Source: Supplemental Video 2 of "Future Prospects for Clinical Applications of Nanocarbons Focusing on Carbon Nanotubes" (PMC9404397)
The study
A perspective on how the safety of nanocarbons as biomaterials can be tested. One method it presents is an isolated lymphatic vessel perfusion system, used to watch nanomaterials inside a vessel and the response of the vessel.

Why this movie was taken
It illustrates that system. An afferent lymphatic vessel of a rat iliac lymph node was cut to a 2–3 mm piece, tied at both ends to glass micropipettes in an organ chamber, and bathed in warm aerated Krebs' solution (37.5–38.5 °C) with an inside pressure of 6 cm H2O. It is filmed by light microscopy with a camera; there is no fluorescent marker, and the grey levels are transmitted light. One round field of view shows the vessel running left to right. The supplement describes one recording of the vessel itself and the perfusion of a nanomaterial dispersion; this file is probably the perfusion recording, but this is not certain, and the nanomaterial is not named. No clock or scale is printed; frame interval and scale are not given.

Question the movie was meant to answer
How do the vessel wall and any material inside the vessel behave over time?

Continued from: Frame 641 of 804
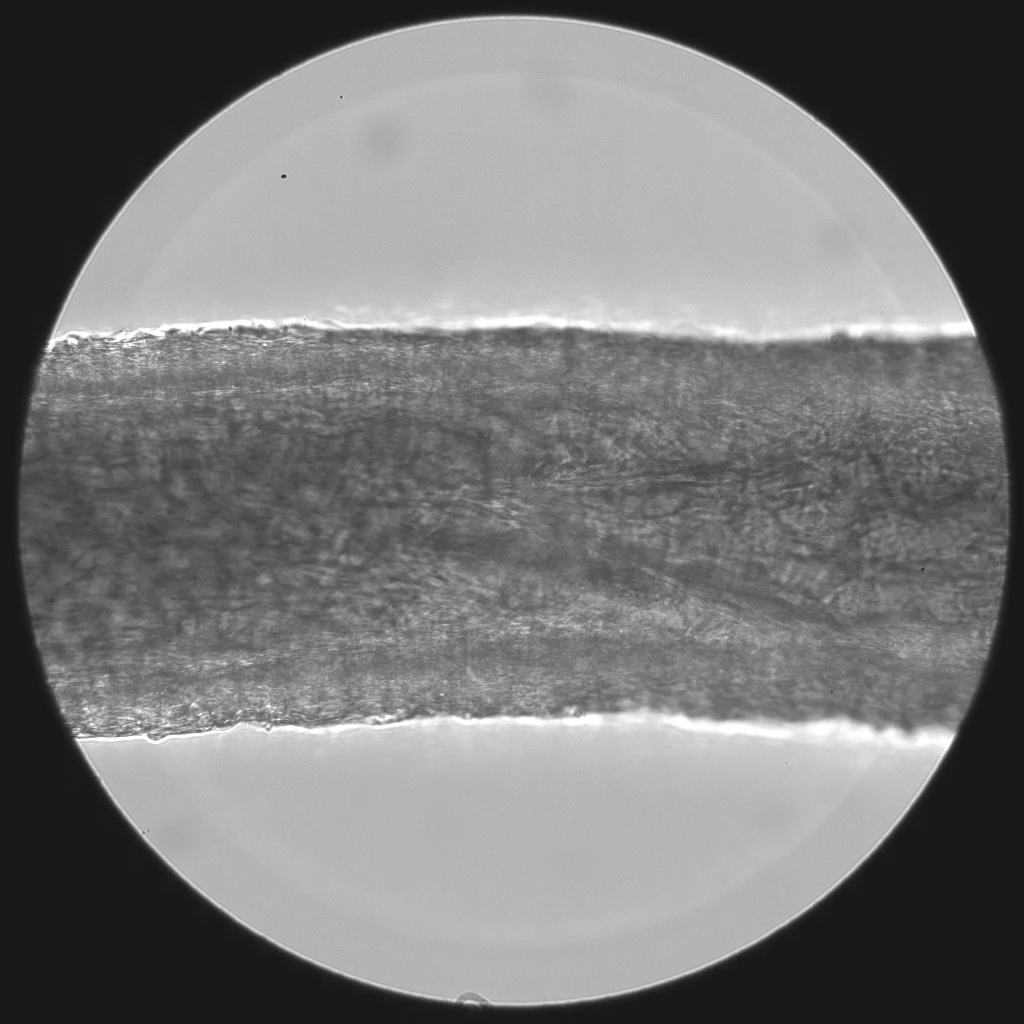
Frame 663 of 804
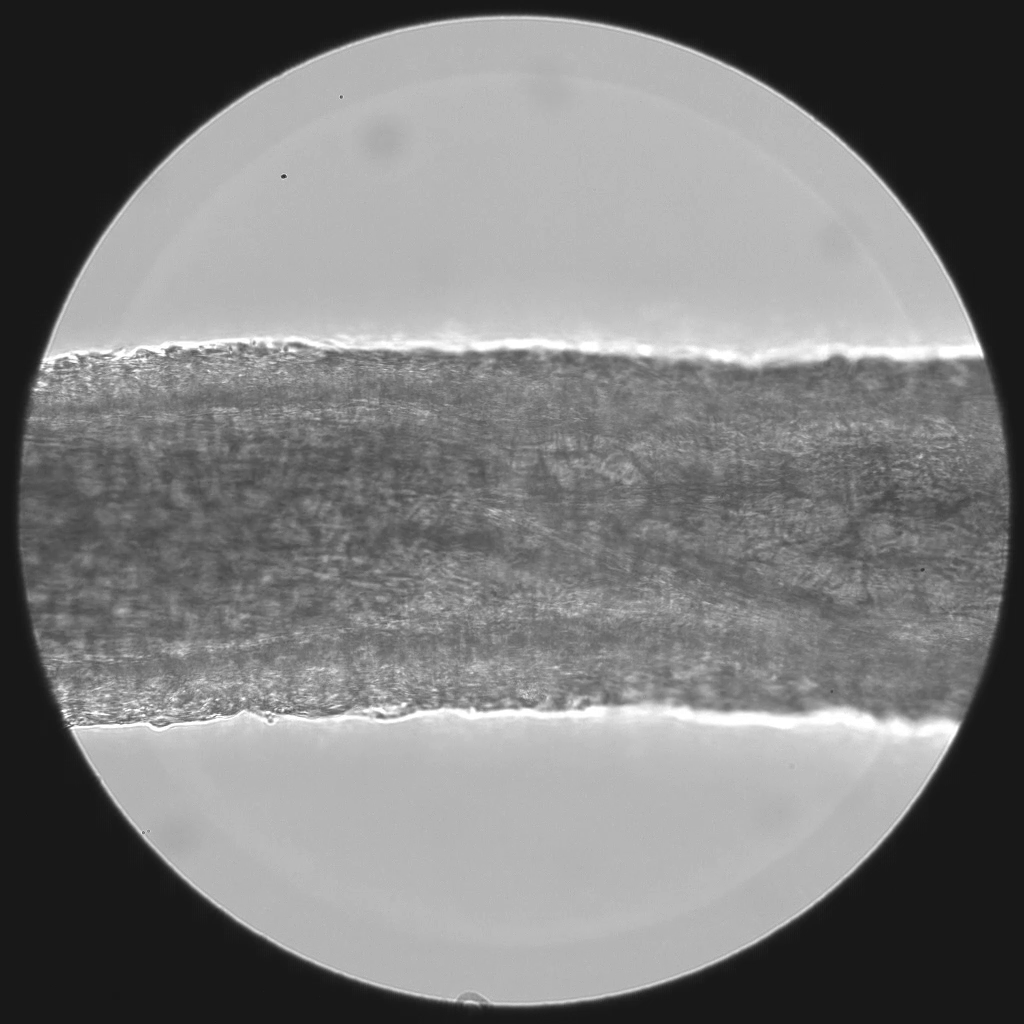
The lymphatic muscle carries its third squeeze toward its peak, with no sign of weakening. The margins converge along the whole visible segment and the vessel loses another 8% of its width, close to the first two beats at frames 129 and 395. The upper margin again moves further, and shortening eases at the end, as expected when muscle tension nears balance with inside pressure. The material filling the lumen is not progressively depressing contraction over these beats, but a steady effect, present since filling, would not show here.

As the lining slackens, the V's upper strand sharpens and then breaks up, while the lower strand persists more softly and crosswise striations spread. The pointed dark patch and curled fold emerge beside the fading upper strand for the third time. Such fixed, phase-locked return strongly favours buckled wall tissue over retained material.

Specks on the V's open side continue away from the valve, more slowly as the squeeze slows, so part of the contents is still being pushed back toward that end. They move past the wall texture and are not attached.

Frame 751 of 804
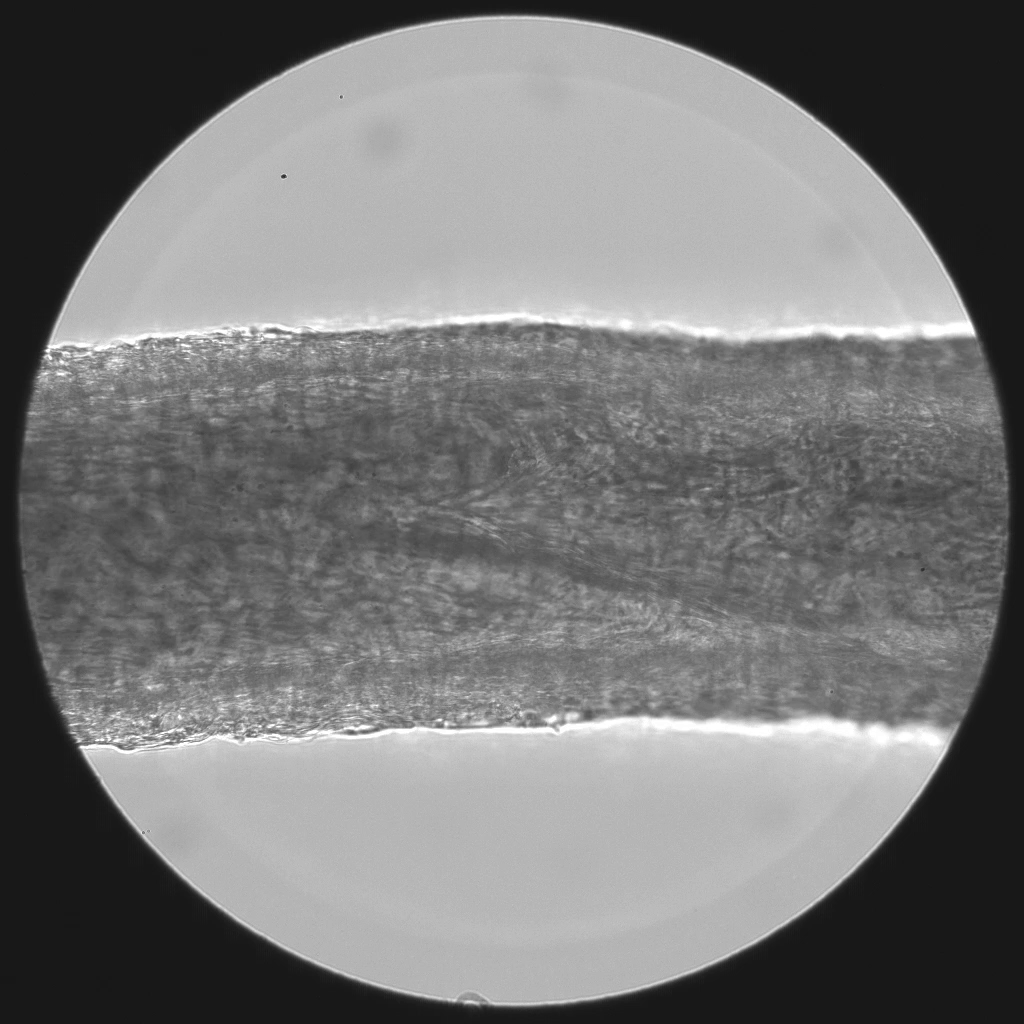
The lymphatic muscle passes the peak of its third squeeze and relaxes again, so three contractions have now reversed. Both walls creep inward by another 6% or so, stay nearly still at about 70% of the filled width, then part with growing speed, regaining somewhat over a third of the lost width. This stage follows its counterparts at frames 215 and 481 by about 266 and 270 frames, so stroke depth, peak pause and rhythm are all steady. The wall probably pauses while muscle tension balances inside pressure, until falling calcium and myosin dephosphorylation release it. Neither lasting constriction nor progressive dilation is building up over these beats. The lumen's paleness at the peak also matches the earlier beats, so absorbing material is neither collecting in this stretch nor washing out.

Specks beyond the V's apex move outward as the squeeze ends, the flow then stalls with the wall, and as it reopens, specks on the open side head toward the valve.

As the lining stretches, the curled fold opens out, the pointed dark patch fades, and the lower strand lengthens and sharpens while part of its V partner returns. That reversal again fits anchored wall or valve tissue unfolding, without showing leaflet motion.

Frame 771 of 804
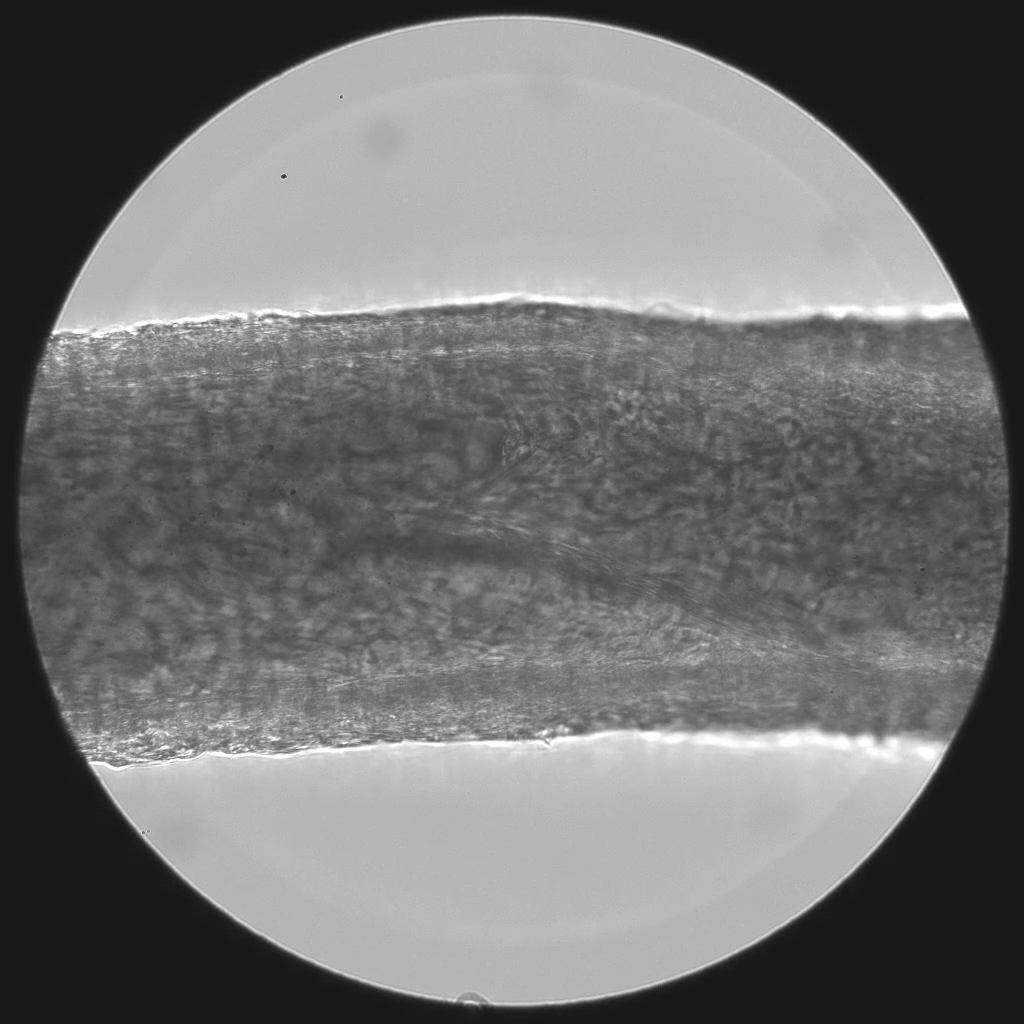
The lymphatic muscle keeps relaxing and the segment refills for a third time. Both walls move outward fairly steadily along the whole visible length, widening the vessel by roughly 8–9%, almost the same as at frames 235 and 501. The interval between those stages, 266 then 270 frames, also holds, so relaxation is as steady as contraction over three beats. Calcium removal and cross-bridge release therefore probably keep their pace, leaving inside pressure to stretch the softening wall.

As the lining tightens, the crosswise striations soften, the V's upper partner breaks up and the curved fold returns above the lower strand, again consistent with anchored tissue following the circumference.

Dark specks on the V's open side again travel mostly toward the valve, as in both earlier refillings. Spots fixed to the wall could also come back into focus at this phase, but they would not slide past the wall texture. So the recurrence here is largely of flow: each reopening draws contents in from the same end. Whether a fraction adheres is not shown.

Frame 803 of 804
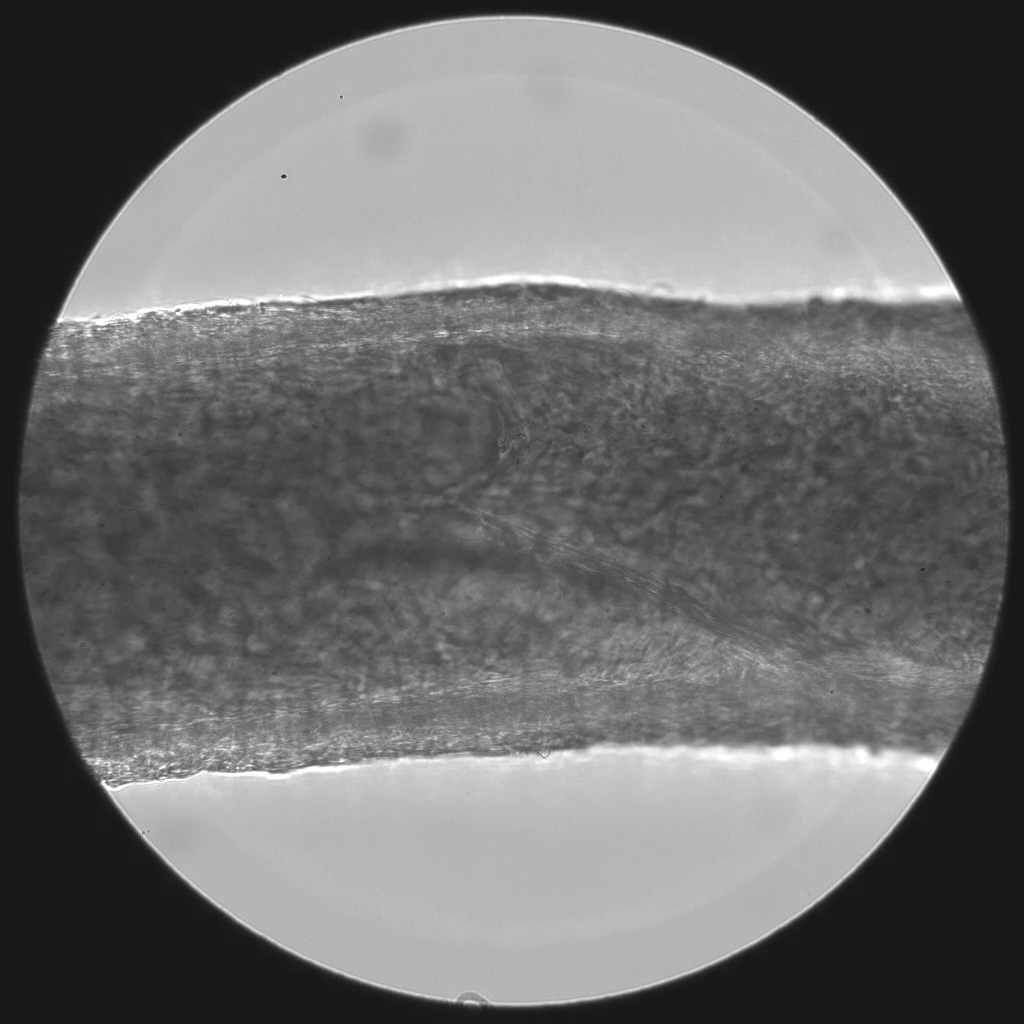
The lymphatic muscle completes its third relaxation, and the movie ends with the pump almost fully refilled. Both walls move outward along the whole visible length, quickly and then more slowly, widening the vessel by about 8–9%. Its counterparts at frames 267 and 533 came 266 and 270 frames apart, so three beats have kept nearly the same timing, depth and recovery. Muscle tension is probably near its diastolic low, with collagen and elastic fibres now balancing inside pressure before the next pacemaker depolarisation.

As the lining tightens, the oblique strand sharpens and the curved fold again becomes an arc above its upper end, consistent with anchored valve tissue, though no leaflet is seen opening or closing. Most specks move toward the V's apex, and those beyond it already travel at about 2% of the vessel's width per frame, as in earlier filled phases. The lumen has regained its starting darkness.

The movie thus shows a steadily beating wall and loose contents that shuttle with each beat, with their fast one-way run toward the apex side in the filled phase. No accumulation is seen over three beats. Adhesion of finer material, and any steady effect of the nanomaterial on the wall, remain open.

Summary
A collecting lymphatic is a muscular tube that pumps lymph. In this piece, the lymphatic muscle makes three rhythmic squeezes. The filled vessel (frame 1) begins to narrow before frame 89, shortens through frames 107 and 129, and pauses at about 70% of its filled width between frames 129 and 215. It then widens through frames 235 and 267. The second squeeze (frames 355–395) and third (623–663) repeat this, with reopening by frames 533 and 803. Matching stages recur every 266–270 frames; no real times are available. If the vessel is round, each squeeze halves its outer cross-section. The lumen, dark with absorbing contents, loses about half its absorbance each time and regains it. From other collecting lymphatics, pacemaker depolarisation, calcium entry and myosin probably drive the shortening, while calcium removal lets pressure refill the vessel. Loose specks stream past the presumed valve toward the V's apex while the vessel is full. During the squeeze they move back toward the V's open end on that side, and, after a brief reflux, outward on the apex side.

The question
Largely answered for the wall and loose contents, not for adhesion. The wall contracts and relaxes regularly, without weakening, spasm or progressive dilation. The companion recording, apparently of the same vessel with a clear lumen, shows that the darkness here is material inside. Specks can be followed: in the filled phases (frames 1–70, 267–335, 533–603) all long tracks run toward the apex side, up to about 2% of the vessel's width per frame. A clump seen at frame 107 also travels. Lumen darkness matches beat for beat, and no new lasting dark deposits were found between filled phases, so nothing visible accumulates. Adhesion before filming, or of finer material, is not excluded. Compared with the companion, the filled vessel is about 15% narrower and shortens by 30% rather than 36%; beats are 268 rather than about 338 frames apart. If both were filmed at one rate, the loaded vessel beats faster. One vessel, with unknown time and pressure changes between recordings, cannot pin this on the nanomaterial.

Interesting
1. Specks run forward fastest when the visible wall is nearly still (such as frames 285–323). That drive must come from elsewhere: muscle further along the piece, or a small pressure difference between the pipettes. I am confident of the flow, not of its cause. Recording pressure at both ends, and repeating after stopping contraction, would separate them.

2. During the squeeze, contents leave the valve region both ways. This fits a valve that closes after brief reflux, with no inlet valve on the open side; models of valves that rest open also predict some backflow (PMC6650476). No leaflet is seen shutting, so confidence is moderate. The V's upper strand also appears in the companion, so it is wall or valve tissue. Focus stacks at fixed diameters, with fluorescent beads, would test this.

3. The visible wall reaches half its narrowing within about 6 to 8 frames (2–3% of a cycle), and the wall beside the valve does so first in all three beats. Muscle cells may be strongly coupled, with a start near the valve, or the thin valve region may simply yield sooner. Confidence is low to moderate. High-speed calcium imaging at several sites, with and without a gap-junction blocker, would measure conduction.

